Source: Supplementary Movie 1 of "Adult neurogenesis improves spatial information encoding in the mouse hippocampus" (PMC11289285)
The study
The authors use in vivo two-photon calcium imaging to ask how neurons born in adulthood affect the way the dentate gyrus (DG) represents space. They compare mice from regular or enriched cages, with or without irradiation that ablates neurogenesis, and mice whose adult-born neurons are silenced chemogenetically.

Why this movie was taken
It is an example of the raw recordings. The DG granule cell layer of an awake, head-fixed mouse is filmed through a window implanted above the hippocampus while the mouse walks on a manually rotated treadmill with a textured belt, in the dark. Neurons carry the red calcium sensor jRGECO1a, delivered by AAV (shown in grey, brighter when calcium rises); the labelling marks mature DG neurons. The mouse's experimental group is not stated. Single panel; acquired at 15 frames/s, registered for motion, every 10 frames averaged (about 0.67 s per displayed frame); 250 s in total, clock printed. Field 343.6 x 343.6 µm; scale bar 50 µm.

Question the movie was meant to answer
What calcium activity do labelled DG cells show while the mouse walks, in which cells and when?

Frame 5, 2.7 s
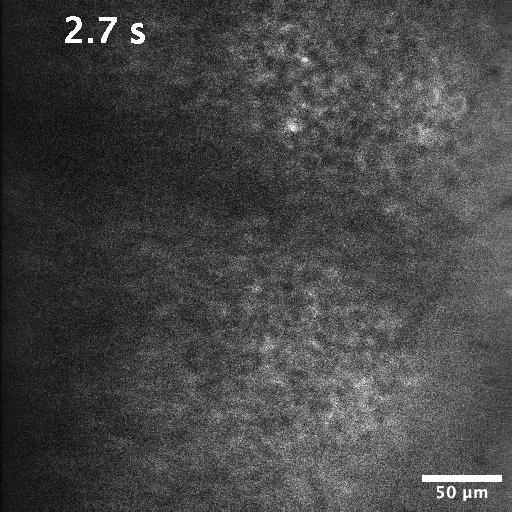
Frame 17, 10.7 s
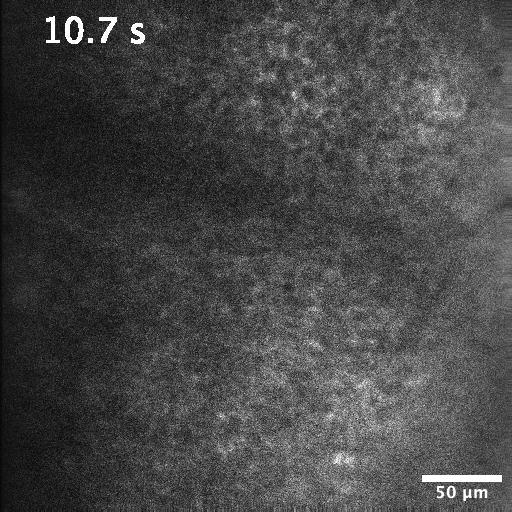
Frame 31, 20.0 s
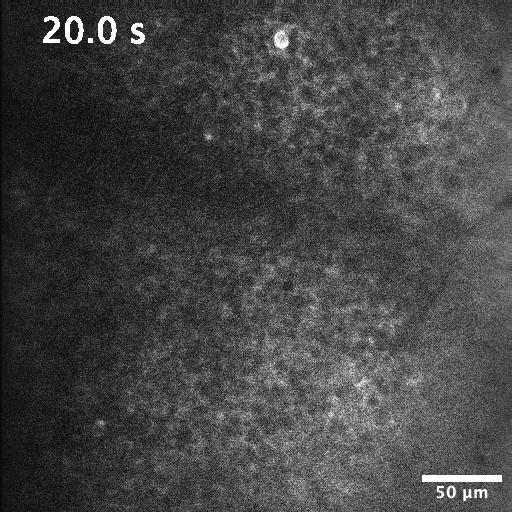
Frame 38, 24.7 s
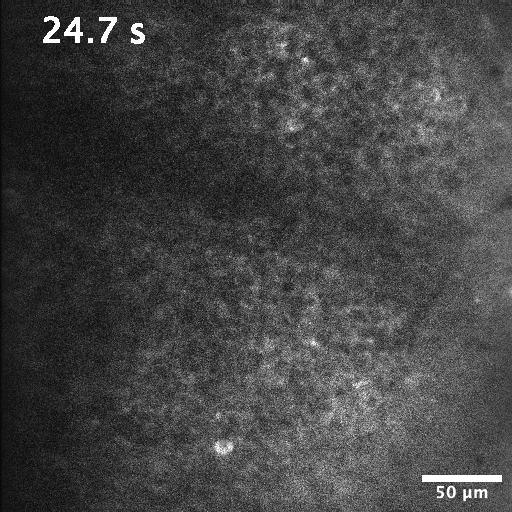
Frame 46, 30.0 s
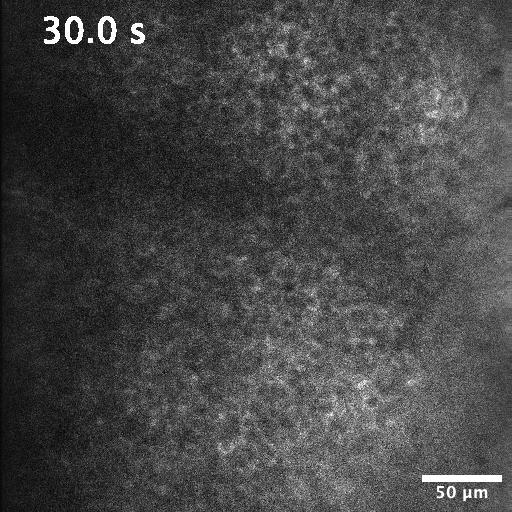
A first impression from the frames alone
The soma and spot that open the film become active together again near 25 s, and the soma again near 85 s. Frames: the soma and spot of 2.7 s are both bright again in the same places at 24.7 s, within the unique part of the film. The spot is still bright at 28.0 s. The soma is a clear crescent at 85.3 s and possibly faintly bright at 149.3 s. Note 13 said no independent repeat of these cells had been seen; these frames contradict it. The later events come just after the dominant cell winds down (ends near 22, 83 and 145 s), roughly two cycles apart. Inference: soma and spot may share input or be parts of one cell, and the soma may respond on some laps and not others. The first interval (about 22 s) is shorter than the later cycle, so the opening lap may have been faster or partial.

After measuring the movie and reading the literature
Neuron responds on every lap, unevenly
A hippocampal neuron that flashes at the start of the film lights up again in all six roughly 30-second cycles, strongly in some and faintly in others, which looks like ordinary uneven tuning to one part of the treadmill belt; a small spot nearby joins it in the first four cycles only.

Two tests that the interpretation needs cannot be run: there is no belt-position record and no z-stack. What follows is one soma and one spot over six cycles in one mouse.

The first reader saw a real thing. A soma at the edge of the upper cell patch and a small spot 45 um away are bright at the start and again near 25 s; the soma returns near 86 s and weakly at 144-149 s. The film hides a repeat: frames 252-376 replay frames 1-125, as matched pixel noise at a lag of exactly 251 frames shows. All events here lie before it. The soma is the same one each time, its centre moving by no more than 1.1 pixels, and focus, brightness and motion explain little of it.

The timing claim needs correcting. The soma rises in 6 of 6 cycles, near 2, 25-32, 54, 86, 113 and 145 s; at most 0.4% of random regions reach as high in the same windows. It does not skip cycles, although its response at 113 s is small. The spot does stop: it rises in the first 4 of 6 and not after. Fifty other active points, without the dominant cell, also repeat at 30.0 s, and the soma's recurrence beats all 2,000 shuffles. A stricter folded test is weaker, p=0.027, and 0.064 with the opening cycle. That 30 s is one belt lap fits the stated speed but is inferred.

Soma and spot correlate at 0.53. My first comparison with distant cells used cells chosen for high correlation. Chosen without that bias, none of 51 other active points matches either one better, so the reader's idea of a special pairing gains some support. Yet a soma about 265 um away matches the spot almost as well, the strength ratio of the pair changes threefold, and which leads varies. Similar tuning in two cells remains the simplest reading; one cell is possible at about 20%. Common input was not tested.

All this is ordinary for the dentate gyrus. The source paper's own traces (Figs 1e, 3a) repeat across laps at unequal heights, run-to-run reliability of granule place cells is measured in PMC9585038, and gradual fading of fields in PMC7486408. The practical lesson is that the last third of the published movie is a repeat and must not be counted as extra laps.

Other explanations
1. Spot is a process of the soma (about 20%, raised after). For: each is the other's best match (0 of 51 active points exceed it), partial r 0.29, lap-permutation p=0.017. Against: soma rises in 6 cycles, spot in 4; image-peak ratio 1.0 to 3.3 in their first three shared windows; spot trails at 1-2 s and leads at 22-24 s; no joining structure; the spot matches a soma about 265 um away almost as well (0.51-0.53, and 0.62 without the opening). Not excluded.
2. Neighbouring somata on different laps: below 3%, by centroid and footprint.
3. Focus or motion: below 3%, by a check and local difference images.
4. Events unrelated to the cycle: about 5%. The block shuffle is strong, the folded test weak.
5. Soma truly skips cycles: below 5%, 6 of 6 detected, the 113 s event weakest.

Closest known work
Nearest: PMC9585038 (opened in passages). Measures run-to-run reliability of granule place cells over many cells; finds it higher in the left DG. Virtual reality.
PMC11289285 (source, opened in passages and figures): same preparation; Figs 1e and 3a show uneven lap responses.
PMC10497831 (opened in passages): two-photon DG imaging on a manually moved tactile treadmill; spatially informative cells keep place responses in even and odd laps.
PMC7486408 (opened in passages): probe-recorded granule cells on a cued belt; field extinction preceded by gradual rate decline over tens of trials. The fading spot resembles it, over only six cycles.
PMC7987346 (search abstract only): synchronous DG events during immobility.
Left as new: only that this soma and spot in this movie behave so, and the undeclared repeat in the film.

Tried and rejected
Events from the repeated section: rejected. Neighbouring soma, focus and motion: rejected. Soma skipping cycles: rejected, 6 of 6. Short first lap: not needed.
Corrected from my first version: I wrote that distant cells match the pair equally well and that the pair is not special. Those cells had been picked from the correlation map, which favours high values. With 51 active points picked without reference to soma or spot, none exceeds the pair. I had also given 0.34-0.50 for matches with distant cells; the soma's match with the soma at (446, 223) is 0.30. The 113 s event, called not significant, passes the window-matched control.
First script failed. One search on lap variability returned only statistics papers; one on granule-cell dendrites gave no direct match.

